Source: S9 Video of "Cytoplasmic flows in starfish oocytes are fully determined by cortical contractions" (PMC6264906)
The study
The authors film living oocytes of the bat star Patiria miniata during meiosis, track the cell outline, measure movement of the cytoplasm, and use a physical model to ask how shape changes, internal flow and polar body formation are related.

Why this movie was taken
It is the drug-treated case, to be compared with untreated oocytes, in which a surface contraction wave and a polar body are known to occur in meiosis I. The oocyte was pre-treated for 1 h with 300 µM blebbistatin, an inhibitor of non-muscle myosin II, before maturation was induced with 1-methyladenine. Single panel, grey-scale transmitted light, one optical plane chosen to contain the animal-vegetal axis; no fluorescent marker. The grainy contrast comes from yolk particles. In an immature oocyte the nucleus lies at the animal pole. Such films were mostly taken at one frame per second at 21 °C; the interval in this file is not stated, and no clock or scale bar is visible in the frames supplied. Oocytes are about 180 µm across.

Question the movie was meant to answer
With myosin II inhibited, what happens to the cell's shape, the movement of its cytoplasm and polar body formation?

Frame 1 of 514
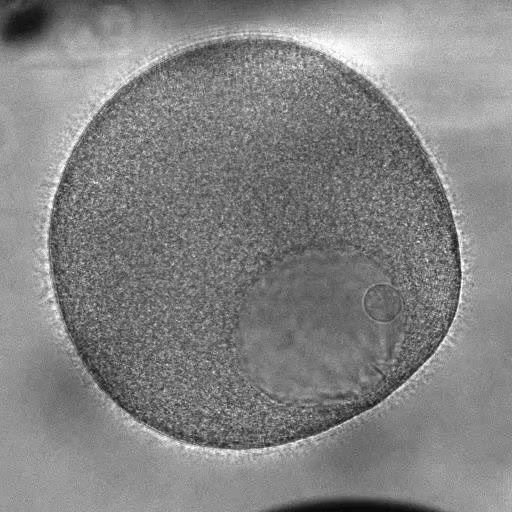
This is a single bat star oocyte at the start of meiotic maturation, still holding its intact or nearly intact nucleus, the germinal vesicle. Yolk particles fill the cytoplasm, while the germinal vesicle excludes them and appears as a smooth region about 70 µm wide containing one round nucleolus. It lies close beneath the lower-right surface, which marks the animal pole, and a fuzzy extracellular coat surrounds the cell.

In starfish, 1-methyladenine acts at the oocyte surface and leads to activation of Cdk1–cyclin B, which breaks down the germinal vesicle. The meiotic spindle then forms at the animal cortex. As Cdk1 activity later falls, a band of Rho-driven actomyosin contraction normally sweeps from the vegetal to the animal pole, deforming the cell and moving its cytoplasm around the time the first polar body is pinched off. Blebbistatin blocks myosin II's force production, so this movie tests which of these events need that motor.

The nucleolus is still sharp and the nuclear boundary is mostly clear, so the contents have not visibly mixed. The envelope is creased on its animal side, perhaps an early sign of breakdown or of cytoskeletal pulling. The cell is already slightly flattened over the nucleus, so later shape must be judged against this starting outline.

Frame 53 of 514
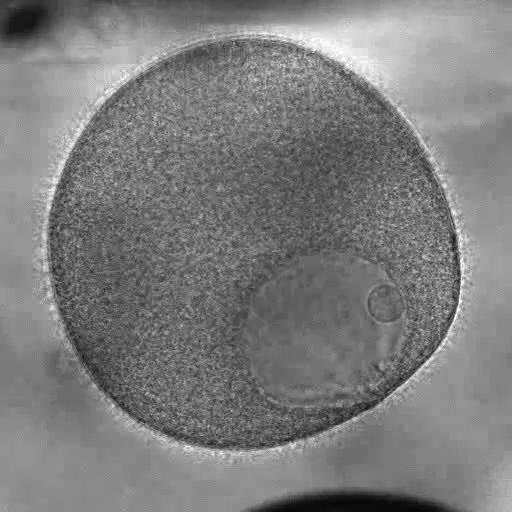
The oocyte is still holding at the stage before germinal vesicle breakdown. Its nucleus continues to exclude yolk, and the nucleolus, which normally dissolves as breakdown proceeds, remains round and distinct, so nuclear and cytoplasmic contents have not visibly mixed.

The nucleolus keeps its diameter of about 18 µm and the germinal vesicle keeps its size within what one optical section can resolve, so there is no sign yet of lost nuclear volume. The creases on the animal side look softer, but image compression also blurs fine texture, so they are weak evidence that breakdown has begun.

The cell outline, including the flattening over the nucleus, is essentially unchanged, and no directed yolk flow is evident. This quiet does not yet show a blebbistatin effect, because the main contraction wave normally comes much later, after breakdown, near first polar body formation.

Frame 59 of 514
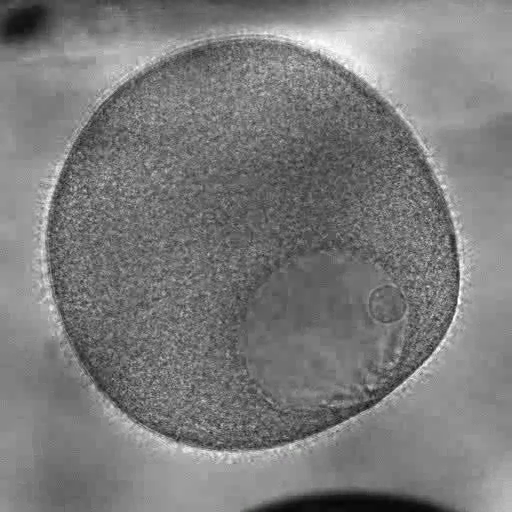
The oocyte is still before germinal vesicle breakdown, with its envelope keeping nuclear and cytoplasmic contents apart. Yolk particles have not entered the nucleus at any point along its edge, and the nucleolus remains round, distinct and the same size.

The envelope's folds are distinct again on the animal side, between the nucleolus and the nearest cortex. The softening described at frame 53 was therefore probably compression or focus rather than progress toward breakdown. Persistent folding could reflect slack membrane or pulling by the cytoskeleton that links the nucleus to the animal cortex, but this view cannot distinguish them.

The cell moves by less than half a micrometre and the yolk shows no stream of its own; the broad shading that shifts across the cytoplasm also drifts outside the cell, so it is not yolk movement. This near-stillness remains pre-breakdown baseline, not evidence about myosin II.

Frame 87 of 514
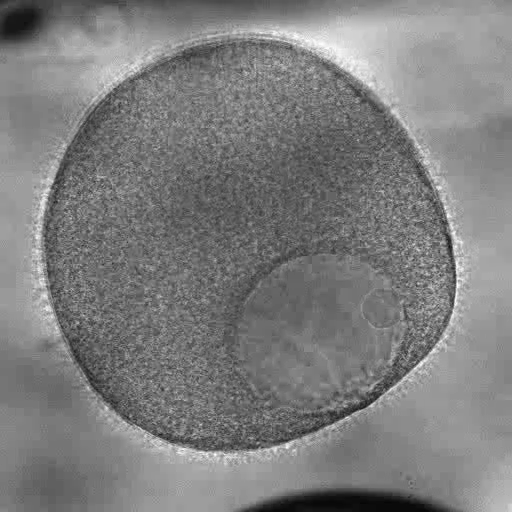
The oocyte now shows its first convincing sign of approaching germinal vesicle breakdown: its nucleolus is losing substance. The nucleolus stayed dense until about frame 73, then faded quickly, and is now a thin outline nearly matching the surrounding nucleoplasm. It keeps almost the same diameter, so its material is probably dispersing in place rather than shrinking inward. Focus is a less likely cause, because the nucleus's vegetal edge remains well defined.

The envelope's animal-side folds also weaken, and that border becomes more granular, perhaps as the envelope loosens or shifts relative to the focal plane. Yolk still does not enter the nuclear interior, so large-scale mixing has not begun. In starfish, the envelope first becomes leaky to smaller molecules as its pores disassemble, before yolk-sized material can cross (PMC7028370), which would fit this order.

The animal surface sinks by about 1.3 µm while the vegetal surface moves outward by a similar amount. Most of this is the whole cell sliding, but the animal side also flattens by about half a micrometre. Untreated starfish oocytes have a small shape wave at entry to meiosis I (PMC5636809), so this could be a weak form of it or simply settling. Maturation is evidently proceeding despite blebbistatin, but the main wave at meiosis I exit remains untested.

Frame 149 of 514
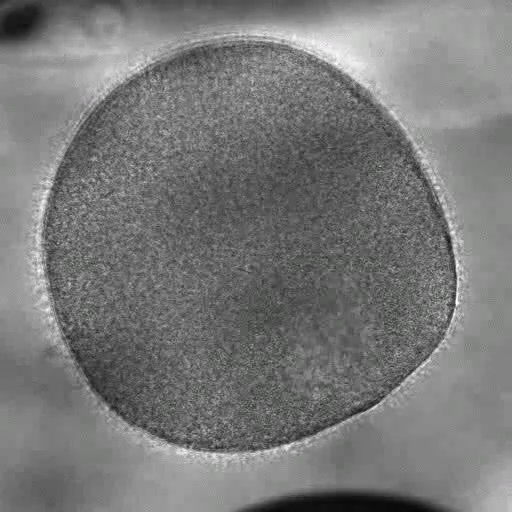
The oocyte has now undergone germinal vesicle breakdown. The nucleolus's faint outline survives to about frame 97 and is gone by 108, supporting the earlier reading of dispersal. The nuclear border then loses its sharp line, and yolk progressively closes in, mainly from the vegetal side and flanks. The clear region is still about 60 µm across at frame 98 and about half that by 149, when only a mottled, yolk-poor patch remains near the animal cortex. A nucleus merely leaving focus is less likely, since its edge breaks up while the cell outline stays sharp.

In other starfish oocytes, nuclear pores disassemble first, then an Arp2/3-nucleated actin shell ruptures the envelope (PMC7028370), and an actin network carries chromosomes toward the animal pole at a rate that blebbistatin does not change (PMC5788506). Neither shell nor chromosomes can be seen here, but breakdown despite blebbistatin suggests that rupture too needs little myosin II.

The cell keeps its flattened animal side and nearly the same outline. Yolk is drawn toward the animal pole by about 8 µm beside the old nucleus and only about 1 µm on the far side of the cell. This is filling of nuclear space, perhaps helped by a contracting actin network, and not a wave-driven stream.

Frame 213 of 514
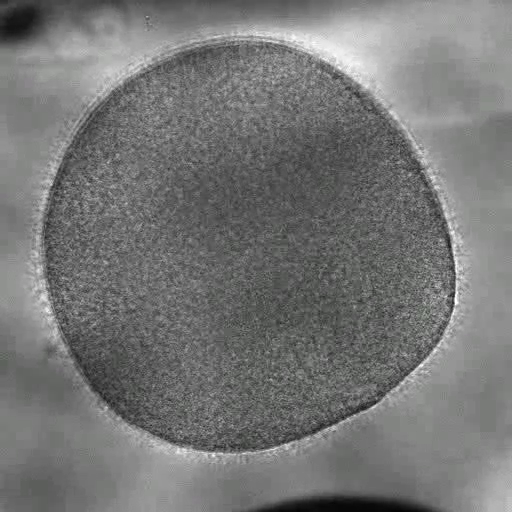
The oocyte is finishing the mixing of nuclear and cytoplasmic contents. The yolk-poor remnant of the germinal vesicle shrinks toward the animal cortex and fades, mostly by about frame 181. By frame 213 yolk texture there nearly matches the rest of the cell. Yolk on the animal side and in the cell centre creeps another 2 µm or so toward the animal pole before stopping, so mixing combines this slow infilling with dispersal. It continues despite blebbistatin, and probably needs little myosin II force.

In other starfish oocytes, an actin network gathers chromosomes within about 8 minutes of breakdown (PMC5788506), and the first meiotic spindle then assembles and anchors at the animal pole. A faint pale spot just beneath the flattened animal surface in the last frames could be a yolk-free spindle region, but it is barely above compression noise.

The cell keeps its flattened animal side and small surface kink, with no travelling constriction, returning stream or polar body bulge. Cdk1 activity is probably still high, a state that normally holds back the contraction wave, so this quiet cannot yet be credited to myosin inhibition.

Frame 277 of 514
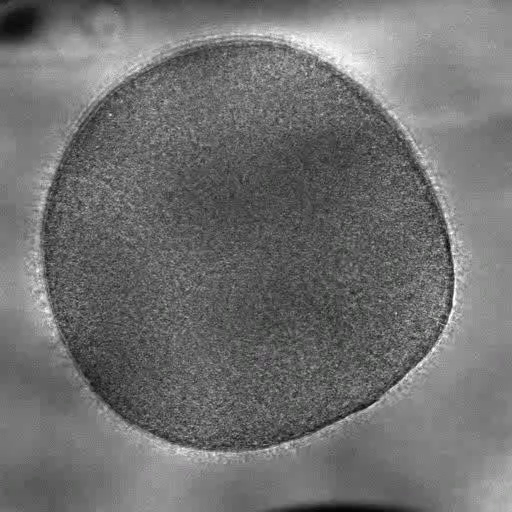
The oocyte is in a mechanically quiet stretch after germinal vesicle breakdown, probably while the first meiotic spindle assembles or sits at the animal cortex. Yolk texture is now nearly uniform up to the flattened animal surface, so mixing of the former nuclear contents looks essentially complete. The pale spot suggested at frame 213 as a possible spindle region does not persist as a distinct structure, so it was probably noise.

The animal flattening and surface kink remain, and the outline changes by only about a micrometre, within what slight drift could produce. No constriction starts at the vegetal pole, no yolk stream crosses the cell, and no polar body bulge appears. The broad vegetal and lateral shading shifts without carrying yolk grains along.

In untreated oocytes, high Cdk1 activity also keeps this period calm until anaphase. Without a known frame interval, the expected wave time cannot be placed, so the stillness is consistent with myosin inhibition but does not yet demonstrate it.

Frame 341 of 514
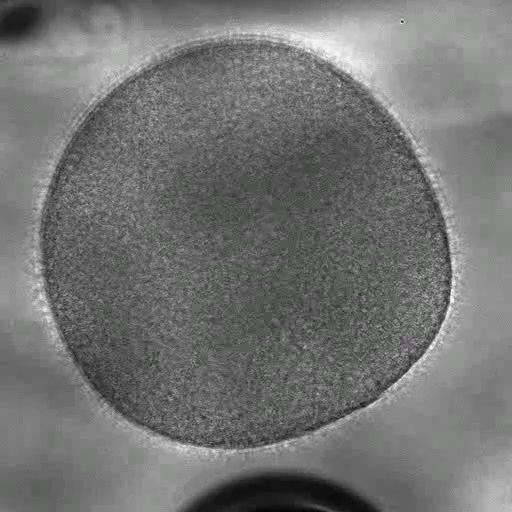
The oocyte, after a long calm, begins a weak surface contraction wave, so it has probably started to leave meiosis I metaphase. Surface and yolk stay still until about frame 318. The vegetal surface then draws in by about 2.5 µm by frame 333, while the animal surface is pushed out by about 1.5 µm. Yolk streams toward the animal pole, moving about 4 µm through the cell centre but only 1 µm along the flanks. That difference shows internal flow and not just a sliding cell.

At about frame 333 the stream reverses. By frame 341 the central yolk has gone back about 4 µm toward the vegetal pole and the vegetal surface is recovering. The animal side is at its most bowed, which explains the softened kink.

In untreated starfish oocytes a Rho- and myosin II-driven band flattens the vegetal cortex first and reaches the animal pole as the polar body forms, and blebbistatin almost completely prevents this contraction (PMC5636809). The same starting place and order here suggest a remnant wave, probably powered by myosin II that escaped inhibition. A dark body outside the cell comes closer around frames 319–324, but the yolk keeps accelerating and then reverses while that body stays put, so a push from outside is unlikely.

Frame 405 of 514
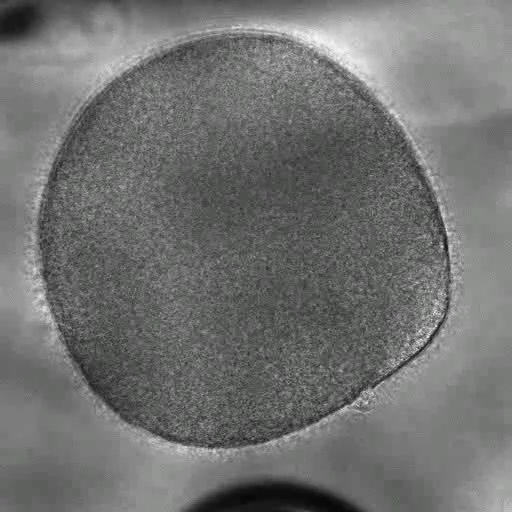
The oocyte completes its weak contraction wave and then pushes out a first polar body bud. Until about frame 350 yolk continues to stream away from the animal pole, another 5 µm through the centre and 2 µm along the flanks. The animal surface sinks by nearly 4 µm and the vegetal surface moves outward by about 2.5 µm, partly because the whole cell slides vegetally. The yolk then stops. Flattening that began beside the animal pole settles onto it by about frame 370, and the neighbouring shoulder sharpens.

The surface at the earlier kink thickens by frame 352, bulges outward quickly by 362, then becomes a compact, granular bud about 10 µm wide. Its position, persistence and timing just after the wave suggest an emerging first polar body rather than a passing bleb, although chromosomes inside cannot be seen.

Anaphase has therefore probably begun, so much of the earlier calm was likely the normal pre-anaphase wait. In this species Arp2/3 is needed for the protrusion (PMC7705106), while blebbistatin does not change the size of the protrusion (PMC5636809). The bud here fits a protrusion driven by actin assembly over the spindle. This is stage-matched evidence that the drug weakens the wave and its flow without abolishing them, while budding still starts.

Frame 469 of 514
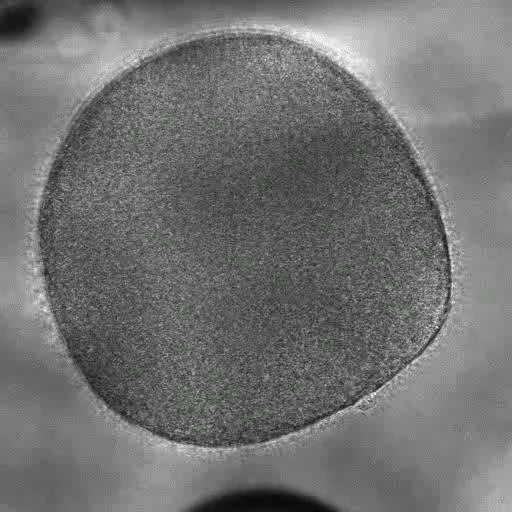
The oocyte is mechanically quiet again and partly relaxes from the flattening that accompanied budding. The flattened stretch between shoulder and bud is deepest around frame 412, then bows outward by a little over a micrometre, mostly after frame 426. The shoulder itself stays nearly as prominent, and the vegetal outline barely moves. Cortical tension left by the weak wave may be subsiding at the animal side; slow elastic recoil could look the same.

The bud stays at the same site but becomes lower by frame 469. The surface at its base looks dark and slightly notched until about frame 426, then becomes a smooth dark line of oocyte cortex that runs beneath the bud. The bud may therefore be largely closed off, but one optical plane cannot show whether a cytoplasmic bridge remains. In other blebbistatin-treated starfish oocytes the polar body fails to pinch off and is reabsorbed (PMC5636809). Its lowering here could be the start of that, or flattening under the extracellular coat or rotation.

No constriction band crosses the cell, and the yolk creeps by only about a micrometre over the whole interval, so the earlier stream is over.

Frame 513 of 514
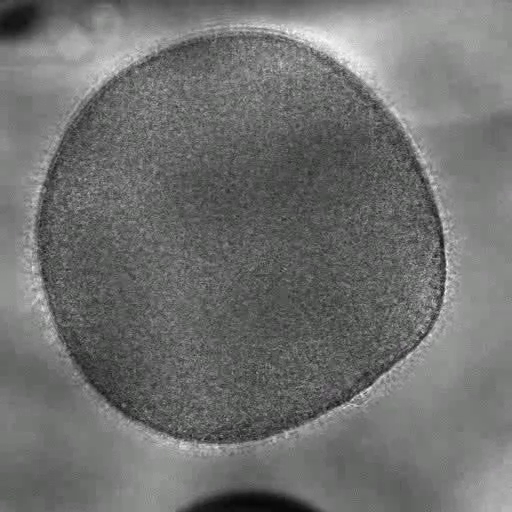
The oocyte undergoes a second, weaker round of contraction and yolk flow before the movie ends. From about frame 488 the shoulder starts to round off and the vegetal surface draws in by about half a micrometre, while yolk creeps toward the animal pole by a similar amount. From about frame 499 the yolk reverses and streams vegetally, by 4–5 µm in the centre and under 2 µm at the flanks, and it is still displaced when filming stops. The animal side is most smoothly curved around frame 503, then sinks by about 2 µm and flattens again, while the vegetal surface moves outward by more than 1 µm.

This repeats the sequence seen from frame 318, about 170 frames later. Starfish oocytes have further shape waves in meiosis II (PMC5636809), so a meiosis II wave is the likely cause, though no chromosomes or second polar body confirm the stage.

The bud stays low and granular at the same site, outside a dark cortical line that blurs as the animal side moves. It has not been reabsorbed, but its separation is unproven.

Overall, nuclear breakdown, mixing and budding proceeded with myosin II inhibited, and two weak waves of flow and shape change remained. Myosin II therefore seems to set the strength of the wave, with incomplete inhibition the simplest reason for the remainder.

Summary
A starfish oocyte matures when surface 1-methyladenine signalling activates Cdk1–cyclin B, which dismantles the germinal vesicle. When Cdk1 activity later falls, Rho-driven actomyosin normally contracts the cortex in a vegetal-to-animal wave as the polar body forms (PMC5636809).

In this blebbistatin-treated oocyte, the nucleolus faded from about frame 73 and was gone by 108. The nuclear boundary broke up, and yolk filled the space by about frame 181–213. The cell stayed quiet until about frame 318. A weak wave followed: the vegetal surface drew in by about 2.5 µm and central yolk moved about 4 µm toward the animal pole by 333, then about 9 µm back by 350 as the animal surface sank. A roughly 10 µm bud rose at the animal surface between 352 and 362 and persisted, becoming lower. A second, weaker reversal of flow with animal flattening began at about 488–499 and continued to the end.

The frame interval is not stated. At one frame per second, breakdown to wave would take under four minutes, whereas about 40 minutes is usual (PMC5636809), so each frame probably represents roughly 10 s. The companion flow movie is also timed at about 10 s per frame.

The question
With myosin II inhibited, the surface contraction wave is weakened but not abolished. Shape changes stay within a few micrometres, partly sliding of the whole cell, and run from vegetal indentation (318–333) to animal flattening (345–370). The cytoplasm still streams, first animalward and then vegetally, faster in the centre than at the flanks (about 9 against 3.5 µm on the return). In one untreated oocyte from the same study, shown for its strong tangential flow, the outline deforms by about 9 µm and central yolk returns by about 50 µm. Polar body formation starts (352–405). By about 440 a dark cortical line runs beneath the bud, but complete separation cannot be judged.

This fits myosin II powering most of the wave and its flow, while the bud protrudes largely without it, as reported before (PMC5636809). Probably some myosin II escaped inhibition. A single oocyte, one optical plane and invisible chromosomes leave the residual force, the meiotic stage and abscission unresolved.

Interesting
1. The bud arises at or very near a surface kink already visible at frames 87 and 213. The kink could mark where the nucleus or spindle is tied to the cortex, or be a chance irregularity. Confidence is high for the location, low for a causal link. Labelling microtubules and cortical actin in many oocytes would test it.

2. The bud becomes lower after about frame 426 but is still present at 513, although other blebbistatin-treated oocytes reabsorb theirs (PMC5636809). It may be closed off, sinking back slowly, or compressed under the extracellular coat. Confidence is moderate. Three-dimensional imaging of membrane and chromosomes beyond the end of this movie would distinguish these.

3. Animalward and then vegetalward flow occurs twice, with reversals at about frames 333 and 499, roughly 28 minutes apart if each frame is 10 s. The second may be a meiosis II wave, showing that the drug leaves the cell-cycle clock running while reducing its mechanical output. Confidence is high for the flow, moderate for the stage. Chromosome and Rho reporters across blebbistatin doses would test it.

